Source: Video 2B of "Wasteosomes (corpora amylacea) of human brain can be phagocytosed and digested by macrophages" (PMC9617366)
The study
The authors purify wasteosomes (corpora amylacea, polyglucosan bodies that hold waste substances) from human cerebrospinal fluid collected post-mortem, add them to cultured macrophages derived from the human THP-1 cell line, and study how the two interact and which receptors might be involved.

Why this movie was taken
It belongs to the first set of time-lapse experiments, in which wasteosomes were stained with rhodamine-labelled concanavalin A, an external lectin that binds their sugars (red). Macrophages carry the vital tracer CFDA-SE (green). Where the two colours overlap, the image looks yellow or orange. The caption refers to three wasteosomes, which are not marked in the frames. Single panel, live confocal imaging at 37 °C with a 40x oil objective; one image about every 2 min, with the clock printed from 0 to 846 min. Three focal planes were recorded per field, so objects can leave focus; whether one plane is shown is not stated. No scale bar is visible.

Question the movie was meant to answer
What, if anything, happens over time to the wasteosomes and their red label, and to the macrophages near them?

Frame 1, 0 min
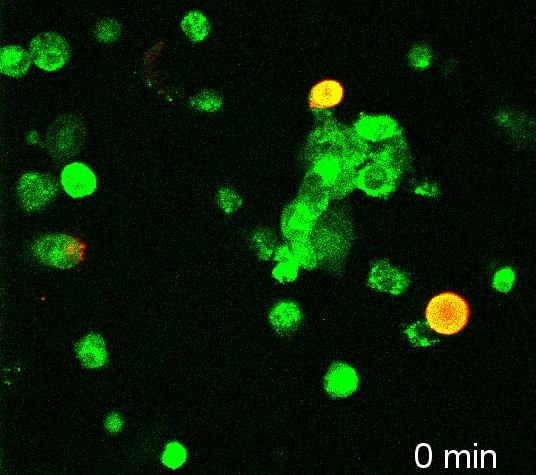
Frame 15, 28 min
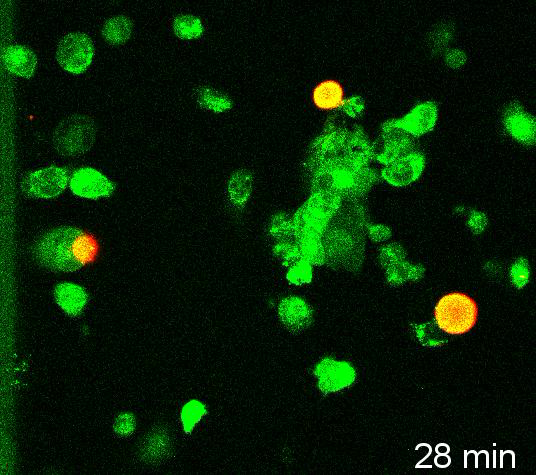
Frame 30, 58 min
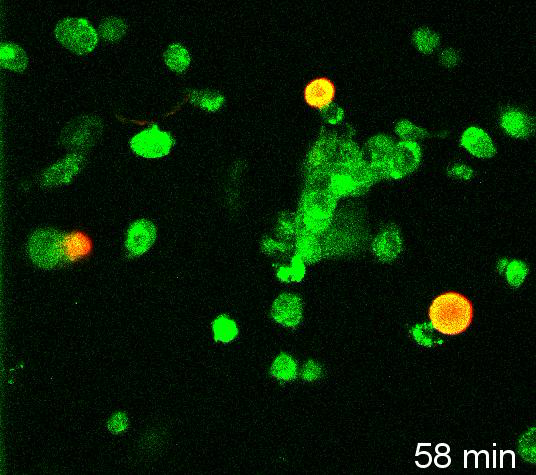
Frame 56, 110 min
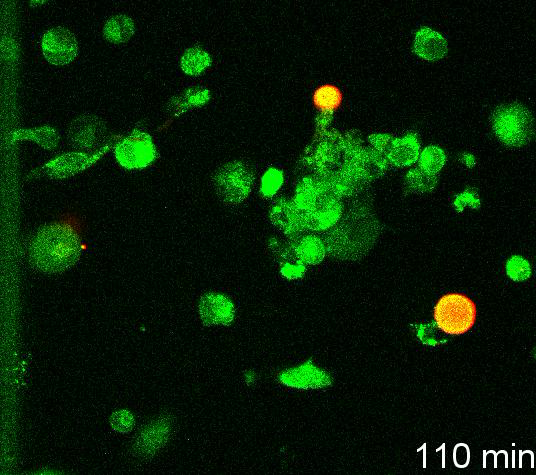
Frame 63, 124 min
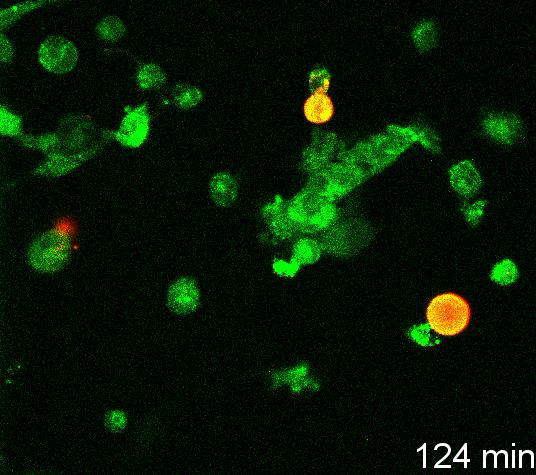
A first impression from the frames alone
The third wasteosome travels almost a full turn around its partner macrophage. In the frames, the body sits on the partner's cluster-facing side at 0-72 min, on the next side round at 120-192 min, on the side away from the cluster at 252 and 410-458 min, on the opposite flank by 506-580 min, and back toward the cluster-facing side at 628-686 min. The order runs in one rotational sense, roughly three quarters of a turn or more over 11 h, then backs up slightly and merges with the partner by 820-846 min. The partner often stays in view while the body disappears, so some disappearances are probably vertical movement over the cell and not only stage focus. Inference: actin-driven surface flow rolls a load too large to swallow and presents fresh coat for stripping. The spindle cell's pull at 234-252 min, or crawling of the partner itself, could give part of the motion. Identity across the long absences is assumed.

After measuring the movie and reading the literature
A waste body wanders around one macrophage
In one pair, a sugar-coated waste body stays by one macrophage for most of 14 hours and shifts through most of a circle around it, but it reverses three times, its fastest swing coincides with another cell touching it, and it leaves view for over two hours, so steady rolling by one cell is not shown.

The cause of the motion cannot be tested here: there is one pair, one visible plane, no marks on the body and no inhibitors. The question that can be tested is whether the body moves round its partner steadily in one direction. I fitted both in each frame and measured the angle between centres where both were visible (297 of 424 frames).

The listed positions are real in this one pair. The body starts at the partner's right, passes above, left and below it to the lower right, spanning 334 degrees. The claimed single direction is not supported. It turns back three times, by 46, 60 and 71 degrees. Of nine visible legs five go forward; net motion is 237 of 589 degrees, which random choice of direction reaches in 34% of cases. The test is weak and cannot prove that no preference exists. At the end the body crosses over, under or into the cell.

Other cells are involved in part. The fastest swing, about 120 degrees in 12 min, coincides with a spindle-shaped cell touching the body. From about 490 to 680 min a group of cells contacts it and it moves off the partner, returning after they disperse. Roughly 245 of 589 degrees occur with such contact. Pulling is inferred from timing. Against this reading, five of nine legs, including two reversals, show no obvious outside puller, so the partner's own crawling, reshaping or sliding probably contributes.

The reader was right that the absences are not field-wide defocus: the other large body keeps its size and brightness. Identity across the 134-min gap is assumed, and apparent size differs somewhat before and after. A red speck on the partner's edge did not follow the body, though it drifts by tens of degrees and may be on the dish. Late angles carry extra error because the partner is faint.

None of five other movies shows a near-full turn, though only Video 2A was measured: two macrophages keep opposite sides of one body for over ten hours. In the main movie a small cell changes sides of another body, judged by eye.

Fig. 2B already shows this body at several positions and marks it out of focus, without comment. The paper describes pulling and joint displacement. The nearest other paper opened shows macrophages pulling a shared oversized fibre (PMC6549298). What remains new is one angle trace with reversals: a small new case of a known kind. Surface-flow rolling is untested, and its predicted steady direction is not seen.

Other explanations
1. Partner's actin-driven surface flow carries or rolls the body as the main cause (about 15%). For: 5 of 9 legs lack an outside puller; the edge speck does not follow the body. Against: those legs run both ways, no sense better than chance, fastest leg coincides with a second cell, body is off the partner for a while. Rolling and sliding cannot be separated. 2. Whole-cell rotation (about 5%): the speck moves far less than the body, but may be stuck to the dish. 3. Different wasteosomes at successive positions (about 10%): long absences; apparent area about 1000 px at f97-115 versus 1250-1290 at f301-330. Focus can explain this and Fig. 2B treats it as one body, but it was not excluded. 4. Stage drift or focus artefact (under 3%): angles are relative; the right-hand body stays full-sized in the absences. 5. Picked by eye for an unusual path: one pair, direction test p 0.34.

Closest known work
Nearest opened besides the source: PMC6549298 (passages): live macrophages on oversized asbestos fibres; filopodia pull targets, and a fibre shared by two macrophages is pulled out of one by the other. Same: an oversized target handled by competing macrophages. Differs: fibre not sphere, no angle. PMC9617366 (source, opened): same pair, positions visible in Fig. 2B, pulling and joint displacement described, no angular motion. Left as new: only the angle trace of one lectin-coated sphere round one cell, with reversals. Abstracts only: PMC8053999 (macrophages fold hyphae), PMC6364505 (amoebae carry microparticles), PMC5299216 (bead moved rearward on a fibroblast lamellipodium by actin polymerisation). Eight literature searches returned no oversized body orbiting a macrophage in titles and openings; a limited search.

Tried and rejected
Whole-frame phase correlation as drift measure: steps of several pixels per frame, probably from moving cells, so relative angles were used. Whole-cell rotation, tested with the edge speck; speck missed in 4 of 18 sampled frames and ambiguous in some. Focus drift as cause of the absences, tested with the other large body. Angles while the body was out of plane or hidden by internal red cargo were discarded. A 25-deg turning threshold gave seven legs and merged across gaps; reported legs use visible windows instead.

